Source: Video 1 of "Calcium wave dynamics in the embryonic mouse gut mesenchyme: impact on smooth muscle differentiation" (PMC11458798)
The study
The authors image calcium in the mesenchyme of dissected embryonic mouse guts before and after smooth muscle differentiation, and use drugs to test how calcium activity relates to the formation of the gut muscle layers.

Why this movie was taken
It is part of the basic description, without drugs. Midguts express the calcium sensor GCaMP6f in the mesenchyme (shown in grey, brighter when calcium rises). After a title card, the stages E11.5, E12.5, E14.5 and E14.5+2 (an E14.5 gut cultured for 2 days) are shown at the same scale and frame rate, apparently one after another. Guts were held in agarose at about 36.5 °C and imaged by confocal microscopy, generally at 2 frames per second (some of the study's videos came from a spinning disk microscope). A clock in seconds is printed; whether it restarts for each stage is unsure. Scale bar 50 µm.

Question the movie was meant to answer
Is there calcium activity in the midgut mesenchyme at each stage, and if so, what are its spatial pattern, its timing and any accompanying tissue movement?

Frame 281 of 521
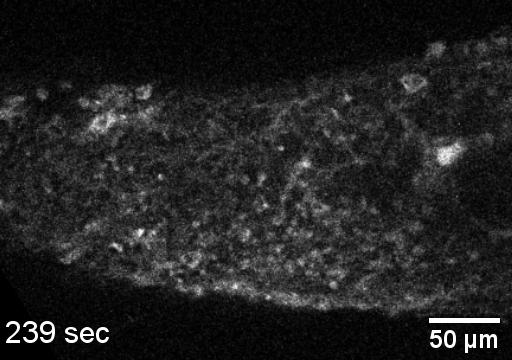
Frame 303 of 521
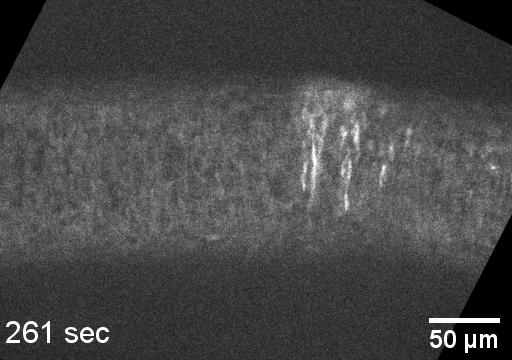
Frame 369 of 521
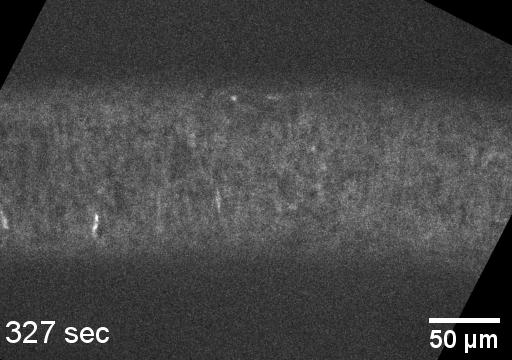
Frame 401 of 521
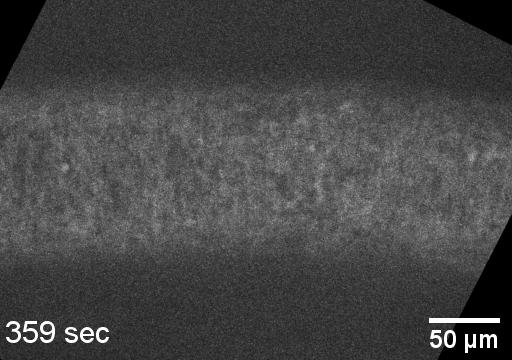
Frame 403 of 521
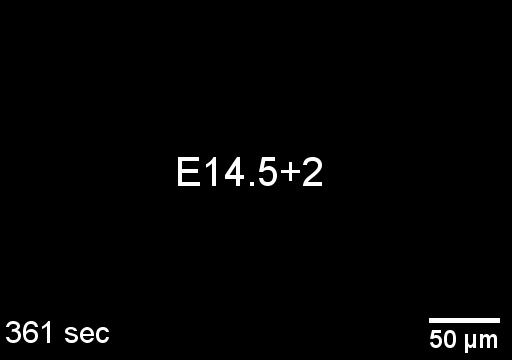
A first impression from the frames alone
Repeated partial-ring conduction bottleneck at one place. In frames 303, 342 and 387 the active band in this stretch covers only one side of the circumference and fades before the other edge. Elsewhere (frame 313) the band reaches both edges. Three waves, which the notes describe as running in both directions or failing nearby, meet the same weak sector. This suggests fixed patchiness in muscle differentiation or coupling rather than random failure. Focal depth across a bent tube is the main alternative.

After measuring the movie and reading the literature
One gut stretch repeatedly disturbs calcium waves
In one 14.5-day mouse embryo gut, five of five calcium waves stalled or stopped in the same short stretch of muscle, but the side that looked silent in still frames lit up in three of them, and 100 seconds is too short to say whether the stretch is truly a fixed weak point.

First, what is missing: whether this is a fixed weak point needs more waves, paced intervals, 3D imaging and staining of the same gut, none of which the movie allows. The one chance test I could run was marginal.

In the E14.5 midgut, calcium rises as a band of circular muscle that moves slowly along the tube. The first reader saw three frames in which the band lit one side only, at one place, and proposed a weak sector.

The snapshots are real, 3 of 3, and one-sided frames are commonest here, though not confined to it. But the lower flank is not dead: it is well recruited in 3 of 5 waves and leads the restart in wave 5. A permanently silent sector is rejected.

What does repeat is position along the gut. Five of five waves, four leftward and one rightward, are disturbed at x about 290-340. Waves 2, 3 and 4 stop; waves 1 and 5 stall and pass. Wave 5 has its longest delay here in both flanks, about 4 s against a median of 0.3-0.5 s per step, and wave 1 its longest in the upper flank. In wave 1 a patch at the stall fires a second time and stays bright over ten seconds.

Could history alone explain this? Waves 2 and 4 arrive 13 s and 8-11 s after the tissue ahead had fired, so ordinary refractoriness may stop them. Wave 3 stops about 21-22 s after the upper tissue ahead fired; that tissue had managed an interval of at least 18-19 s, but the true interval is cut off by the start of the segment, and the lower flank gives no clear comparison. Wave 5, meeting long-rested tissue, is the best evidence for a local weakness. Against it, wave 5 later dies elsewhere, similar delays occur at x=120, 180 and 370, and random stops would cluster this closely in 4-6% of draws, or about 22% for two of three when the dependent wave 4 is left out.

I favour a local low conduction margin acting together with recovery state, at about even odds. Coupling, muscle density and reporter mosaicism are untested. Stalls also occur in the E14.5 colon, while most waves cross the E14.5+2 midgut field.

The paper reports initiation, direction, frequency and speed; I found no stalls or fixed failure sites in the text or Figs 1-4. Stable drop-out sites are known in adult mouse intestine, and conduction block is a standard term. This is at most an embryonic candidate of a known kind, in one gut.

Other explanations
1. History only (refractory wakes plus chance), no fixed defect; about 30%. For: W2 and W4 arrive 13 s and 8-11 s after the tissue ahead fired; W3 and late W4 areas are partly complementary (8461 and 7323 px, 1785 shared, 401 in neither, of 14400); clustering of stops is only marginal against chance. Against: W5's long stall after long rest; W3's upper-flank stop.
2. Fixed silent sector on the lower flank (first reader's version); about 3%. Against: the lower flank fires in 3 of 5 waves and leads W5's restart.
3. Focal depth across a bent tube; about 8%. For: one plane, nearby bend, moving edge. Against: lower-flank baseline at x=290-330 is 92-95 vs 94-103 nearby and fine contrast only slightly lower; focus cannot delay or stop a front, though it could hide an out-of-plane route.
4. Mosaic reporter; about 5%. For: mesenchymal expression arises off-target in about 25% of embryos. Against: does not explain stalls.
5. Mechanical effect of local contraction; about 4%. Width varies during waves; frames were not stabilised.

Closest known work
Nearest: PMC4740389 (opened), adult mouse intestine and model: wave drop-outs at stable positions, kept when gap junctions are inhibited, mimicked by locally reduced coupling. Same: repeated failure at a place. Differs: adult interstitial-cell pacemaker network, contraction maps, regular oscillators. Left as new: an embryonic, cell-resolution candidate in one gut.
PMC5775268 (opened): review defining conduction block, collision and re-entry in gut slow waves.
PMC5319669 (opened): chick embryo; opposing waves annihilate, propagation appears with an uninterrupted muscle ring; no fixed failure site in passages read.
PMC12373395 (opened): chick organoids; no local block in passages read.
PMC12680748 (opened): 3D muscle maps; markers appear discontinuously along the gut; no calcium data.

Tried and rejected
Permanent dark flank: rejected. Low baseline or clear defocus: not found. Exact stopping line: rejected, since positions shift by 35-40 px with threshold. Clustering of stops as proof: not decisive. Refractoriness alone: weakened by W5 and W3's upper flank, not excluded. Star-shaped bright patch (308-322) as permanent cause: unlikely, quiet before W3-W5; cell type unknown; a similar patch at x 3-20 flashes repeatedly. Printed clock gives roughly 15-30 µm/s (my arithmetic) while the paper gives about 50 in Results and about 30 in Discussion, so absolute seconds are uncertain; comparisons within the segment are not affected.

